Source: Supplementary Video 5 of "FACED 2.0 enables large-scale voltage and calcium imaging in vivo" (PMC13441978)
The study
The authors build a two-photon microscope that sweeps a line of laser foci at 1 MHz, tile the fields sideways and oscillate the objective in depth, and test it on voltage and calcium imaging in mouse and zebrafish brains.

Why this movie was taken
It is a volumetric test on a small brain. A nacre zebrafish larva, 6 or 7 days old, Tg[Elavl3:H2B-GCaMP6s], is mounted dorsal side up in agarose; no stimulus is described. The calcium sensor GCaMP6s is targeted to neuronal nuclei (brighter when calcium rises). The volume is 555.6 × 800 × 360 µm, 15 µm between planes, 96 ms per volume, 16× 0.8 NA objective, 920 nm excitation. Images are greyscale and denoised with DeepCAD-RT; the methods say activity videos show change above each pixel's minimum, after illumination correction. After a title card, depths play one after another, so a jump in Z is a new plane of the same recording, not later time. Z and time are printed; scale bar 50 µm. Fields are tiled side by side, so faint vertical bands can be seams.

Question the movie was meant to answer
What does nuclear calcium signal look like over time at different depths of the brain?

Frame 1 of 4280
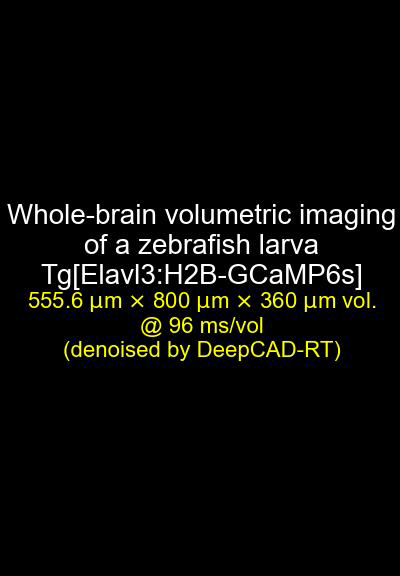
The system is the brain of a 6 to 7 day old zebrafish larva, roughly a hundred thousand neurons packed into a transparent head. From front to back it runs from forebrain (telencephalon, habenulae) through the optic tectum to cerebellum and hindbrain. By this age larvae hunt and swim, so these circuits are already working, and they stay active without a stimulus.

When a neuron fires, voltage-gated channels admit calcium, which spreads from the cytoplasm through nuclear pores. The elavl3 promoter drives GCaMP6s in most neurons, and the H2B histone fusion holds it on chromatin, so each neuron should report as a separate nuclear spot while axons and dendrites in the neuropil stay mostly dark. The nuclear signal is known to lag spiking and decay over seconds, so it reports bursts and sustained firing better than single spikes. Sampling every 96 ms should follow these transients comfortably, and stacked planes can show which regions are active together. If the display shows change above each pixel's minimum, a dark nucleus may be quiet rather than absent.

This frame is only the title card, naming the line, volume and rate; no tissue is visible, so the brain's activity state cannot yet be judged.

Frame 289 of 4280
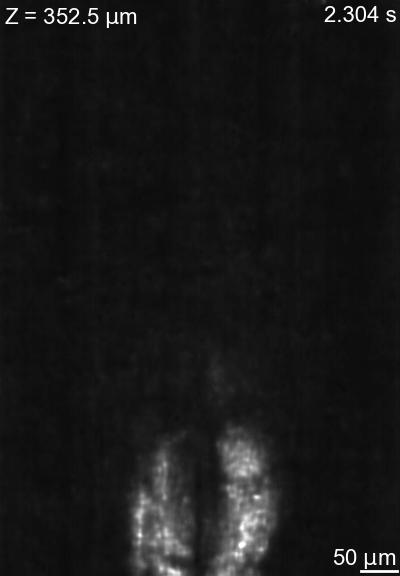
Neurons in these paired masses beside the midline become more active as the recording opens. Between 0 and 2.3 s the H2B-GCaMP6s signal rises by about a third in the mass on one side and by a fifth in its partner, while a compact cluster at the near end of the stronger mass hardly changes. Because neighbouring neurons behave differently, rising nuclear calcium is more likely than a general change in brightness, although the 0 s image is blurrier and denoising at the start may exaggerate the step. The H2B tag shows in the grain: small bright points within each mass rather than a smooth neuropil glow, though crowding blurs many together.

The shape would suit hindbrain, but telencephalic lobes are also possible until neighbouring planes show which end is the head. The dark strip between the masses runs dead straight, so it is probably largely a tile seam rather than a ventricle.

The two sides are not matched: one is more evenly bright at its near end, its partner shows thinner strands. Slight roll of the head, cutting the sides at different levels, could explain this as well as unequal calcium. Most of the field lacks clear nuclei, which at this extreme of the stack may mean little brain in the plane rather than silent neurons.

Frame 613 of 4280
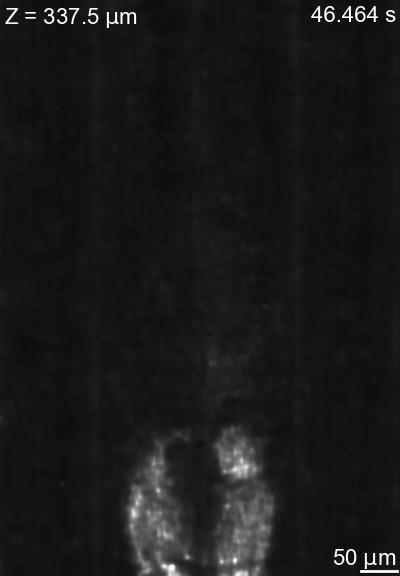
Neurons in both masses pass through a burst of activity at the start of the recording. At both depths the signal climbs over the first 2 to 3 s, falls mostly by 12 s, and then stays low: the mass opposite the thin-stranded one loses about 40% of its peak, its partner about 30%, and the compact cluster about a quarter. Because the peak comes after the blurred opening image rather than in it, settling of the scan or denoising does not explain it well. A fall spread over several seconds suits slow nuclear calcium after a burst; for this sensor a decay time of 3.5 to 4.1 s is known (PMC8154985). Neither a spontaneous bout nor a response to scanning onset can be excluded. Bleaching fits poorly, because the signal levels off after 12 s and rises slightly again around 34 to 37 s.

The compact cluster keeps its sharp border in both planes, so it is probably a distinct nucleus rather than a passing patch of activity. Its partner side remains a thin arc of nuclei around a dark core, perhaps neuropil, so anatomy or head tilt explains much of the asymmetry.

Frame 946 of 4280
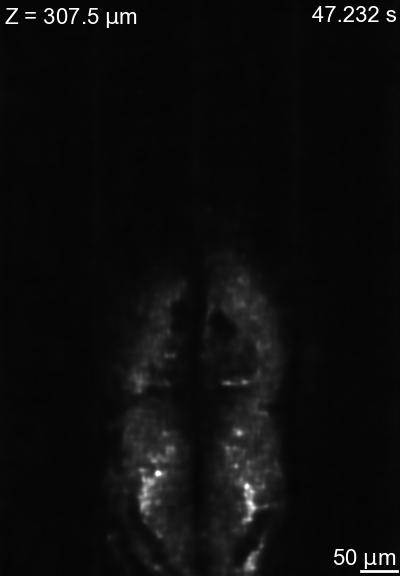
Neurons behind the dark transverse band repeat the opening burst and then show a weaker second one. At 322.5 and 307.5 µm both masses are brightest at about 3 s, fall by a third by 12 s, and rise again by 15 to 20% around 35 to 38 s. The shared timing on both sides suggests a common drive. At 307.5 µm, matching groups of nuclei on both sides stay bright throughout, fitting tonic firing or high resting sensor signal in mirrored populations, with the bursts riding on top. Short transverse rows beside the band do not act as a pair: one is strongest in the first seconds and stays low, while the other is brightest at 31 to 34 s and fades by 47 s.

The rest is new anatomy. As the planes step from 337.5 to 322.5 and 307.5 µm, the brain extends into a tapering second pair of masses beyond the band, probably a fissure or fibre tract with few nuclei. One side crosses it clearly at 322.5 µm, while its partner catches up only at 307.5 µm, which strengthens the case for head roll over unequal activity. The compact cluster I called a distinct nucleus may instead be this tissue cut obliquely. Which end is the head remains unclear.

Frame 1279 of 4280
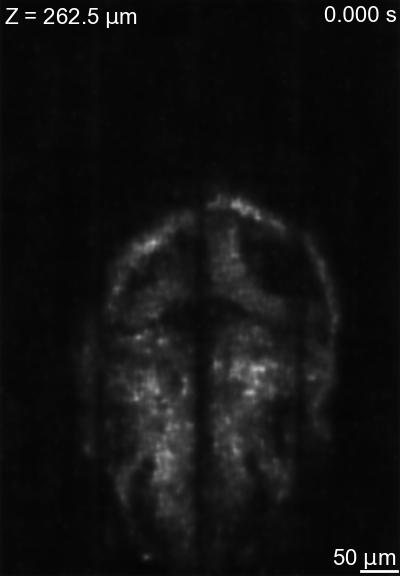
The hindbrain enters the same active state twice. At 292.5 and 277.5 µm, neurons in the tapering masses are bright on both sides until about 8 s, fall to roughly half by 15 s, and stay low to about 29 s. They then brighten together to a peak near 36 s and fade again by 46 s. About twice as many nuclei join both episodes as chance would give, so largely the same population is recruited again. The tissue shifts sideways by only about 1 µm during the second episode, far less than a nucleus, so calcium is a better explanation than movement. Attempted swimming could be the drive, since hindbrain neurons are active when restrained larvae swim (PMC6134141), but no tail record tests this.

Other neurons keep their own course: several clusters stay bright from 15 to 48 s, and a nucleus beside the dark band is lit mainly from about 19 to 34 s.

Small clusters recur at intervals along both sides, roughly the spacing expected of rhombomeres, which supports hindbrain. The rounded end beyond the band, with nuclei around darker, probably neuropil-rich cores, would then lie toward the head, as midbrain or hypothalamus. The 0 s glow at 262.5 µm suggests that the opening episode reaches this depth too, though that image is blurred.

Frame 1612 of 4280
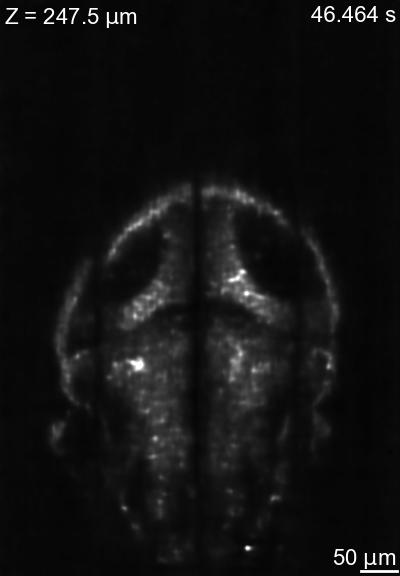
Hindbrain neurons repeat their two shared episodes, while part of the tectum is most active between them. At 262.5 and 247.5 µm, groups behind the dark band are bright on both sides from 2 to 9 s, low from 12 to 28 s, and bright again near 37 s. One lateral cluster rejoins at about 35 s and stays bright to 46 s after its neighbours fade, so its drive probably lasts longer. It appears at both depths, so this may be one population or axial blur of it.

What lies ahead is now probably the optic tectum. Each half has nuclei packed beside the midline and flaring outward along its rear edge around a dark core, as expected of periventricular neurons bordering nucleus-poor neuropil, so tectum replaces my hypothalamus option. The steady rim is more likely the surface of the tectum or skin than active neurons.

At 247.5 µm, one tectal half climbs from the start to a peak near 26 s and declines by 46 s. The other peaks near 37 s, with the hindbrain, and again at 46 s. Spontaneous tectal assemblies, compact groups that fire together without stimuli (PMC6021757), could explain such local timing. The opposite courses of neighbouring groups argue against whole-brain movement; true alternation between the sides remains unproven.

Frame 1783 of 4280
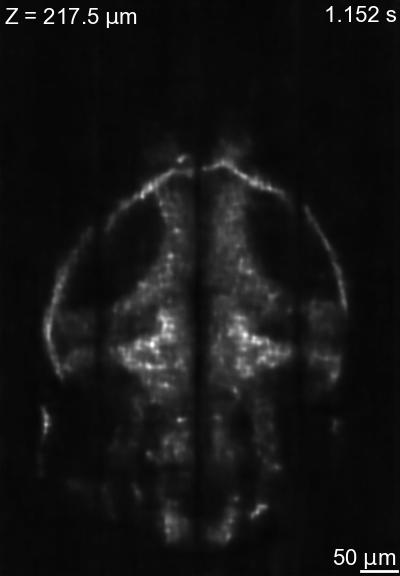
Tectum and hindbrain follow different time courses. At 232.5 µm, periventricular neurons at the rear of one tectal half hold a bright cluster from about 10 to 28 s, just when neurons behind the tectum are quiet. Those hindbrain neurons are bright to about 8 s, dim by 12 s, recover to a peak at 35 to 38 s and fade again by 42 s. The opposition is not tectum-wide, because the other tectal half brightens with the hindbrain at 35 to 38 s. Both tectal halves rise once more at 47 s. Tectal assemblies and hindbrain motor networks are each known to be spontaneously active, but this pattern cannot show that one inhibits the other. A single nucleus at the outer edge of the neuropil lights between 8 and 15 s and persists, possibly a superficial interneuron, though a skin cell fits too.

At 217.5 µm, 1.2 s, mirrored wing-shaped groups behind the tectum glow strongly, probably cerebellum or anterior hindbrain. The tectum is much dimmer, so uniform scan settling explains the early glow less well, although regional anatomy also contributes.

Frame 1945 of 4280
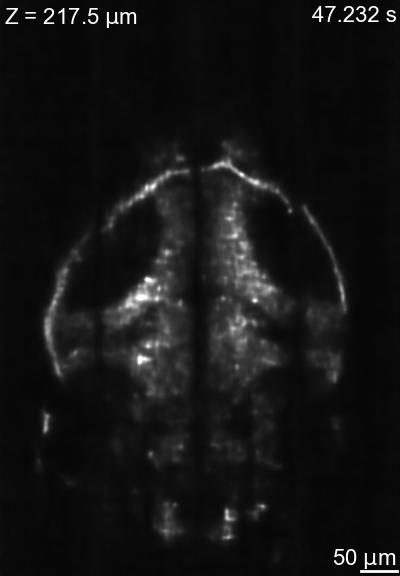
Both tectal halves surge together at the end of this interval, in a different event from the one that drives the hindbrain. At 217.5 µm the wing-shaped groups, probably cerebellum or anterior hindbrain, peak at 3.5 s, fall to half by 15 s and recover on both sides at 35 to 38 s, their second shared episode. They have largely quietened again by 42 s. Between 43 and 47 s the tectum then rises by about 60% along the rear of one half and along most of the periventricular band of the other, while the wings change much less. This weakens my idea that the sides alternate. Shared input or commissural recruitment could link the halves, but neither is shown here.

Earlier the two halves differ. The rear group of one half brightens while the wings are fading, holds from about 10 to 31 s and eases by 40 s; the other half stays low apart from small rises near 22 and 36 s. Such opposite changes make real calcium much more likely than uniform scan settling.

Behind the more active rear cluster, a few lateral neurons also flare at 47 s while their mirror region does not, so recruitment there is local rather than global.

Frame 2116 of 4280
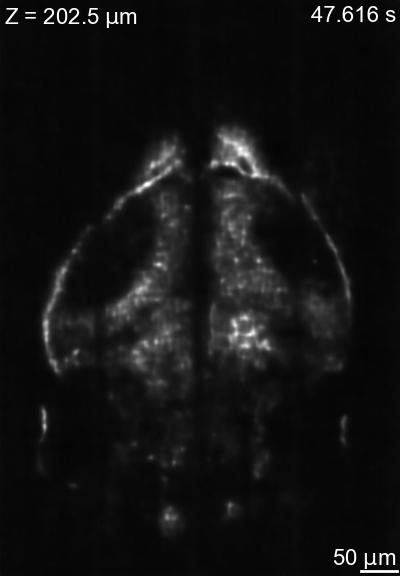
Front to back, the brain splits into regions with different activity at this depth. A new pair of neuron masses in front of the tectum stays bright from 6 to 48 s. The larger has a dark, nucleus-free hole, probably neuropil or a vessel. Their position suggests habenulae, known for high spontaneous activity (PMC9450562), although telencephalon is possible.

Some tectal neurons join the two episodes seen in the hindbrain. One nucleus in the rear band of one half is bright from 4 to 11 s, falls to a third by 17 s, and returns to full brightness at 36 to 38 s; a few nuclei along the neuropil edge also light at 36 s. That rear band brightens diffusely by 45 to 48 s, matching the surge 15 µm away but weaker, so the late event extends across depth or blurs between planes. Behind the tectum, one side loses half its opening signal by 15 s, while a compact cluster on the other side stays active throughout and is strongest at 48 s. These neighbours share a depth but not a schedule, so local circuits differ.

Nuclei in both halves look transversely streaked at 31 s, but the tissue shifts by well under 1 µm, so scanning jitter is likelier than brain movement. The rim passes between tectum and the anterior masses, so here it is probably the tectal surface.

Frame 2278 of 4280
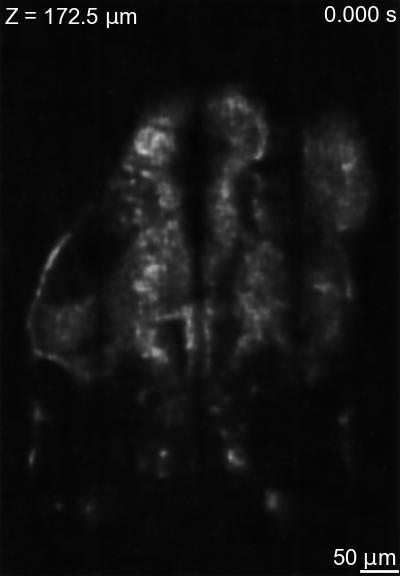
The forebrain and tectum behave differently at 187.5 µm. In front, both anterior masses stay bright throughout and now show nuclei ringing a dark core. That matches the known layout of habenulae, where neurons surround neuropil (PMC5670518), so the hole I noted is more likely neuropil than a vessel, and the steady signal fits tonic firing.

Tectal periventricular neurons are more intermittent: many are bright up to 9 s, dimmer by 16 to 23 s, and bright again near 36 s, the hindbrain's two episodes. One neuron bordering the neuropil keeps its own time. It is dark until 23 s, lights by 25 s, peaks near 30 s and is half as bright by 39 s, as expected of a burst read through slow nuclear GCaMP6s. Mirrored groups at the rear, probably anterior hindbrain, are bright in the first seconds, dim from about 13 to 30 s and rise again on both sides at 34 to 39 s, more strongly on one side. A close neighbour of that stronger group peaks near 23 s instead, so even adjacent neurons need not share the schedule.

At 172.5 µm, a lateral mass appears on one side only, possibly an eye reached first through head roll, but the blurred opening frame needs confirmation.

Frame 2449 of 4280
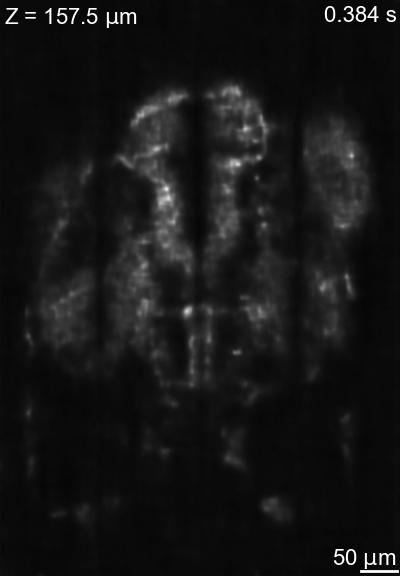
The two shared episodes reach this depth strongly. At 172.5 µm, a rear cluster on one side, at the tectum-hindbrain border, doubles to quadruples in brightness from 5 to 9 s, is low from 16 to 28 s and is brightest of all at 35 to 39 s. A smaller mirror group does the same, peaking at 9 and 37 s. A tectal nucleus 30 µm higher kept nearly the same times, but it lies about 90 µm farther forward, so these are separate sites sharing a schedule rather than one population or axial blur. Not every neighbour joins: one rear nucleus is brightest near 21 s, between the episodes. Front tectal nuclei also brighten at 35 to 39 s.

Forebrain neurons do not follow. The compact front ring stays bright throughout, while its partner stays dim, more likely unequal sectioning than silence.

At 157.5 µm both front masses become rounded lobes, separated from narrow midline columns, probably thalamus. Correction: this suggests telencephalon, so habenula may apply only to the compact ring. Faint lateral tissue opposite the possible eye supports head roll. This blurred opening frame cannot show activity changes.

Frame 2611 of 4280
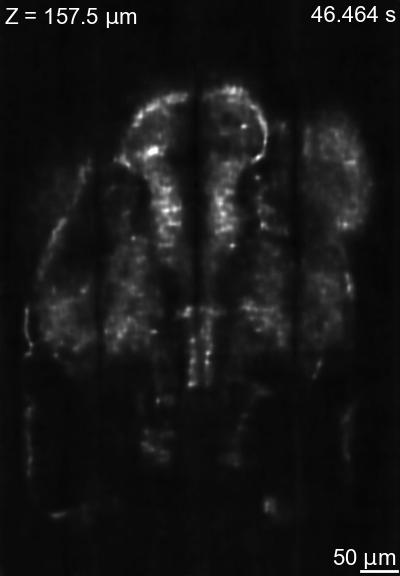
The paired columns behind the telencephalon, still probably thalamus, recruit their neurons one side after the other. One column dims from 5 to 14 s, then climbs steadily by three quarters to a peak near 37 s, the time of the second hindbrain episode. Its partner stays much dimmer, with only a slight rise at 35 s, and brightens by a third between 44 and 46.5 s, when the first has already lost about a quarter of its peak. A brain shift or illumination change should not raise one column while the other falls, so calcium is the better explanation. Because H2B-GCaMP6s decays over seconds, the signal left in the first column at 46 s does not show that it is still firing.

The partner's late rise coincides with the tectal surge seen at about 47 s in a plane 60 µm away. Shared input or thalamo-tectal coupling could link them, but timing alone cannot say. The two columns may therefore belong to different events rather than to one wave crossing the midline.

A compact cluster at the rear of one telencephalic lobe stays bright from 7 to 46 s, suggesting tonic activity. The narrow midline rows farther back also persist, with a small rise near 35 s.

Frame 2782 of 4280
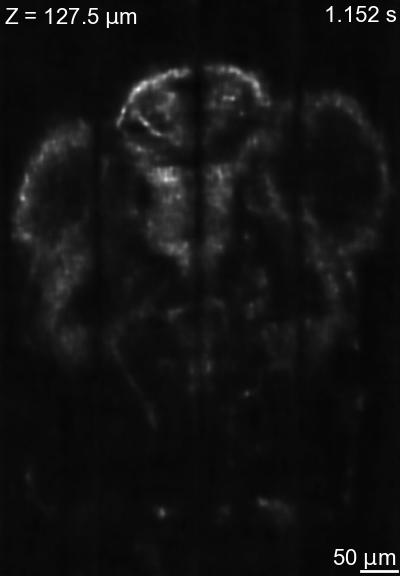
The thalamic columns repeat their sequence at 142.5 µm. The leading column is bright to 8 s, dimmer at 15 s, and climbs again to a peak at 35 to 40 s while its partner stays weak. By 46.8 s the leader has fallen by about a fifth and the partner has brightened by a quarter in under 3 s. This supports one-sided recruitment followed by the other side, though axial blur from the neighbouring plane could contribute. Clusters of distinct nuclei farther back, near the midbrain on both sides, light at the same late moment, so the partner seems to join a wider event.

Telencephalic neurons follow their own course. Front nuclei in one lobe brighten together by 24 s, and one then outshines its neighbours to the end; in the other lobe, a second nucleus joins a steady one by 15 s. Far behind, a lateral cluster, perhaps ventral tectum, rises by 20 s and persists.

The lateral masses are now clearly eyes: one becomes a hollow ring at 142.5 µm, the other at 127.5 µm, confirming head roll. Nacre larvae keep retinal pigment, which probably darkens the interiors. The blurred 127.5 µm opening frame shows anatomy only.

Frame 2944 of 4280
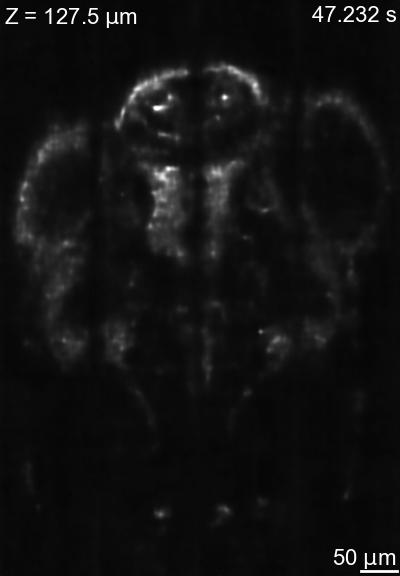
Neurons in two mirrored clusters behind and medial to the eyes become active together late in this interval: they stay dim through 42 s, begin to rise by 45 s and are about three times as bright by 47 s, with distinct points within them. A seam probably splits each cluster, and ventral tectum or neighbouring midbrain is my best guess. The timing matches the 47 s tectal surge about 75 to 90 µm away, too far for axial blur alone, which supports a shared event reaching several depths. It does not show which region leads.

The thalamic columns join differently here. The column that led at 142.5 and 157.5 µm now takes part in the late event, brightening by about 30% along its length between 40 and 47 s, while its partner rises only slightly. The one-side-then-the-other sequence therefore does not extend to this depth, and the columns probably contain groups with different timing.

A few telencephalic neurons stay bright from 8 to 47 s among dark surroundings, fitting sparse tonic activity. The front rim stays steady, so the late rise is not a general brightening.

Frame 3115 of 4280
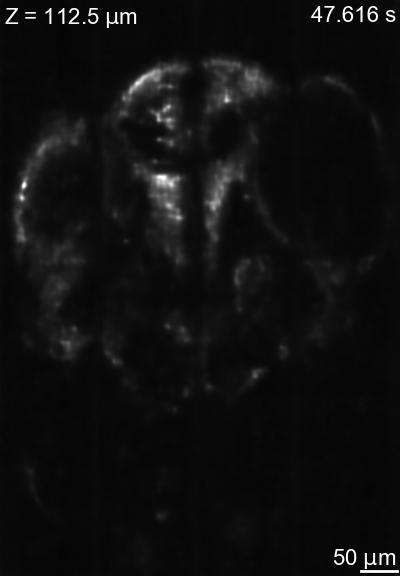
Neurons in one telencephalic lobe hand off activity within a small group: one nucleus at the rear edge of the lobe lights by 8 s, holds to about 29 s, weakens from 31 s and is nearly gone by 43 s, while a close neighbour, weaker at first, strengthens from about 27 s and is bright at 40 to 48 s. Steady surroundings make tissue movement an unlikely cause. In the other lobe, a tight cluster stays lit throughout, fitting sustained activity.

Of the paired columns, one is bright to about 8 s, dims by 20 s, recovers fully at 34 to 36 s and falls again by 43 s, so it follows the two episodes shared by hindbrain and thalamus. Its partner also dips, then rises gradually from 22 s and holds its level to 48 s. The difference in the late seconds is a weak version of the sequence at 142.5 and 157.5 µm. At this ventral level the columns may include preoptic area as well as thalamus.

Behind one eye, a lateral cluster faint at 40 s brightens by 48 s, matching the late event 15 µm away, but its mirror region barely responds. Head roll or axial blur could explain that asymmetry.

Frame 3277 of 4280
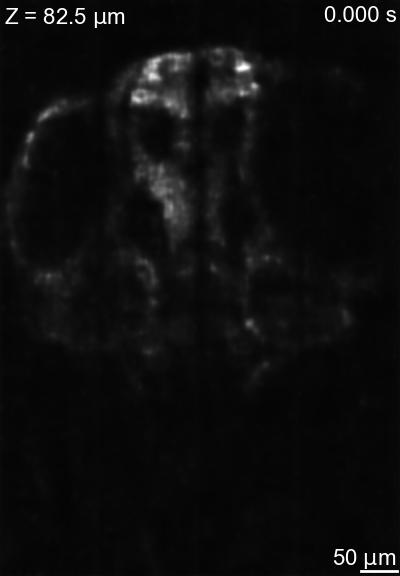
Neurons at the rear edge of one telencephalic lobe are recruited into a small active group at 97.5 µm. One nucleus is already bright at 9 and 16 s; by 23 s a medial neighbour and a weaker lateral one have joined it, and the bright pair persists to the end at 46 s. This is addition rather than the hand-off seen 15 µm away. Sustained firing fits, as does repeated bursting blended by slow nuclear GCaMP6s decay. In the other lobe, a rear-lateral cluster strengthens by 32 to 39 s and is strongest at 41 to 46 s.

The stronger column behind, increasingly likely to be preoptic area at this depth, keeps the shared schedule: bright to 9 s, a quarter dimmer by 18 s, back to its starting level at 36 s and down again by 43 s. Its partner stays weak and rises slightly at 46 s, so the pair's imbalance persists, though head roll may contribute. Any late event is small here.

At 82.5 µm the forebrain narrows, and its bright frontmost patches may be olfactory bulb. Because this opening frame is blurred, their activity cannot be judged.

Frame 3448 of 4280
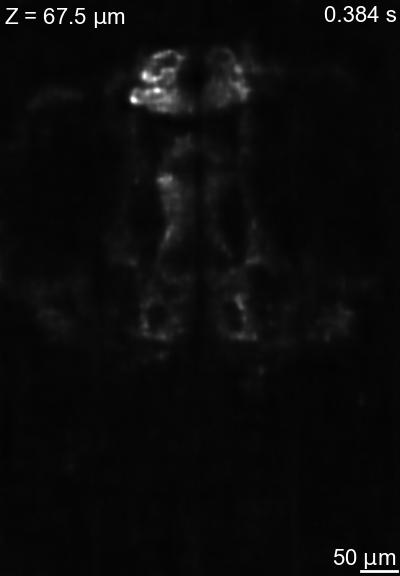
Neurons in a lateral cluster behind one eye fire in two clear episodes. At 82.5 µm the cluster peaks at 4.6 s, falls to about a fifth by 16 s, stays dark to 30 s and returns almost fully at 37 s before fading by 46 s. Its mirror cluster behind the other eye is weaker but keeps the same times, which are those of the hindbrain and the rear cluster 90 µm higher. Both lie about 200 µm from the midline, apparently outside the brain at this level, so cranial sensory ganglia such as the trigeminal are a good guess. Sensory feedback during attempted movement could then recruit them. A spot nearer the midline fades from the first seconds without returning, so movement of the whole region explains the recurrence poorly.

Neurons in the paired front patches, still probably olfactory bulb, keep local schedules while both patches stay active overall. In one, front-lateral nuclei are strong to about 16 s, then a rear nucleus stands out until 32 s and fades; in the other, the front-lateral cluster weakens from 28 s while a rear-lateral nucleus strengthens. The stronger preoptic column stays active and its partner weak, again suggesting anatomy or tilt.

At 67.5 µm, mirrored rings of nuclei around dark cores are probably hypothalamus; the blurred opening frame shows anatomy only.

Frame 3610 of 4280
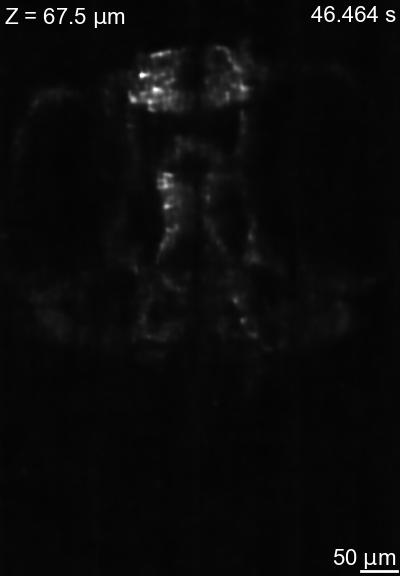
Ventral neurons at 67.5 µm show two patterns: sustained activity in the olfactory bulb and preoptic column, and two bilateral episodes in clusters behind the eyes. In one bulb, two nuclei stay bright from 7 to 46 s, fitting tonic firing or a high resting sensor signal. The stronger preoptic column also stays lit at its front end and hardly changes, while its partner remains weak.

The lateral clusters behind both eyes are now almost equally strong. Both peak at 5 s, fall to between a fifth and a half by 18 to 28 s, peak again at 35 to 37 s and are weak by 46 s. The same schedule appears 15 µm higher with the same sign on both sides. A tilt or depth shift would be expected to raise one plane or one side while lowering the other, so firing is the better explanation. Shared input to separate populations is plausible, and if these are cranial ganglia, sensory feedback from the larva's own movement is one candidate. The 47 s surge is not evident in these clusters.

One correction: one of the supposed hypothalamic rings resolves into an oblique row of nuclei, making that identification less secure.

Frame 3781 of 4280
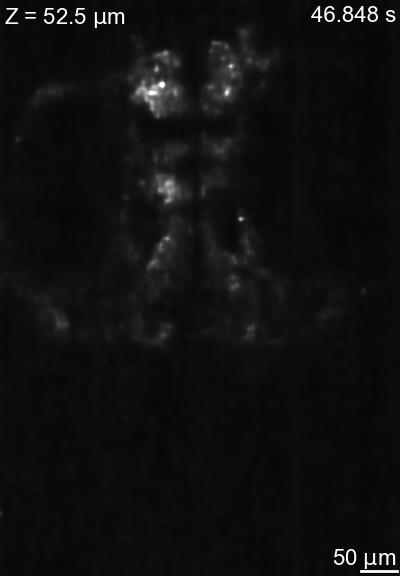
Olfactory bulb neurons and a compact one-sided group, still probably preoptic, stay active throughout at 52.5 µm. In the stronger bulb the rear-lateral nuclei never go dark, and one medial nucleus stands out from about 30 to 47 s. In the other bulb, a lateral group is strong to about 8 s, dims by 15 s, and shows two separate bright nuclei at 47 s. Tonic firing with a few neurons changing their output would fit. One neuron beside the dark space next to an eye is bright only at 47 s, but a single late view cannot distinguish a burst from a cell moving into the plane.

The preoptic group as a whole changes little in brightness, although it looks like an oblique band at most times and blockier at 14.6 and 47 s. Its steadiness contrasts with the cluster behind one eye, which is bright in the first 8 s, low from 12 to 30 s, peaks again at 35 to 37 s and then fades; its partner is barely visible here. This is the third successive plane in which that cluster keeps the same two episodes, with no reversal between depths, so recurring firing remains more likely than a shift in depth.

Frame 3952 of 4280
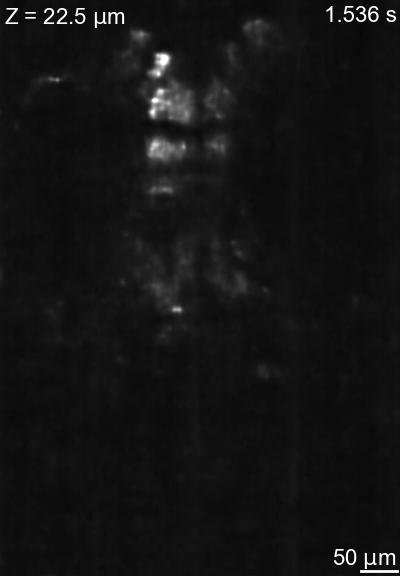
Ventral forebrain neurons at 37.5 µm show sustained activity with a brief early peak. In the stronger bulb, and along the edge of its partner, front-lateral nuclei are bright at 8 s and dimmer by 17 s, while many nuclei farther back in the stronger bulb stay lit to 40 s. Two preoptic bands persist too; in the rear one, a nucleus remains prominent throughout, fitting tonic firing. Farther back, probably in hypothalamus, a cluster on the weaker side is bright at 8 s, faint to 33 s, then has one bright nucleus at 40 s, not the most prominent of the earlier ones. Axial shift could still contribute.

The dark strips between bulb and preoptic bands cross the midline on both sides and never change, so they are probably commissures, perhaps anterior commissure and optic chiasm. One correction: the patches just ahead may therefore include ventral telencephalon as well as bulb.

At 22.5 µm, paired patches in front of them could be olfactory epithelium; this blurred opening frame shows anatomy only.

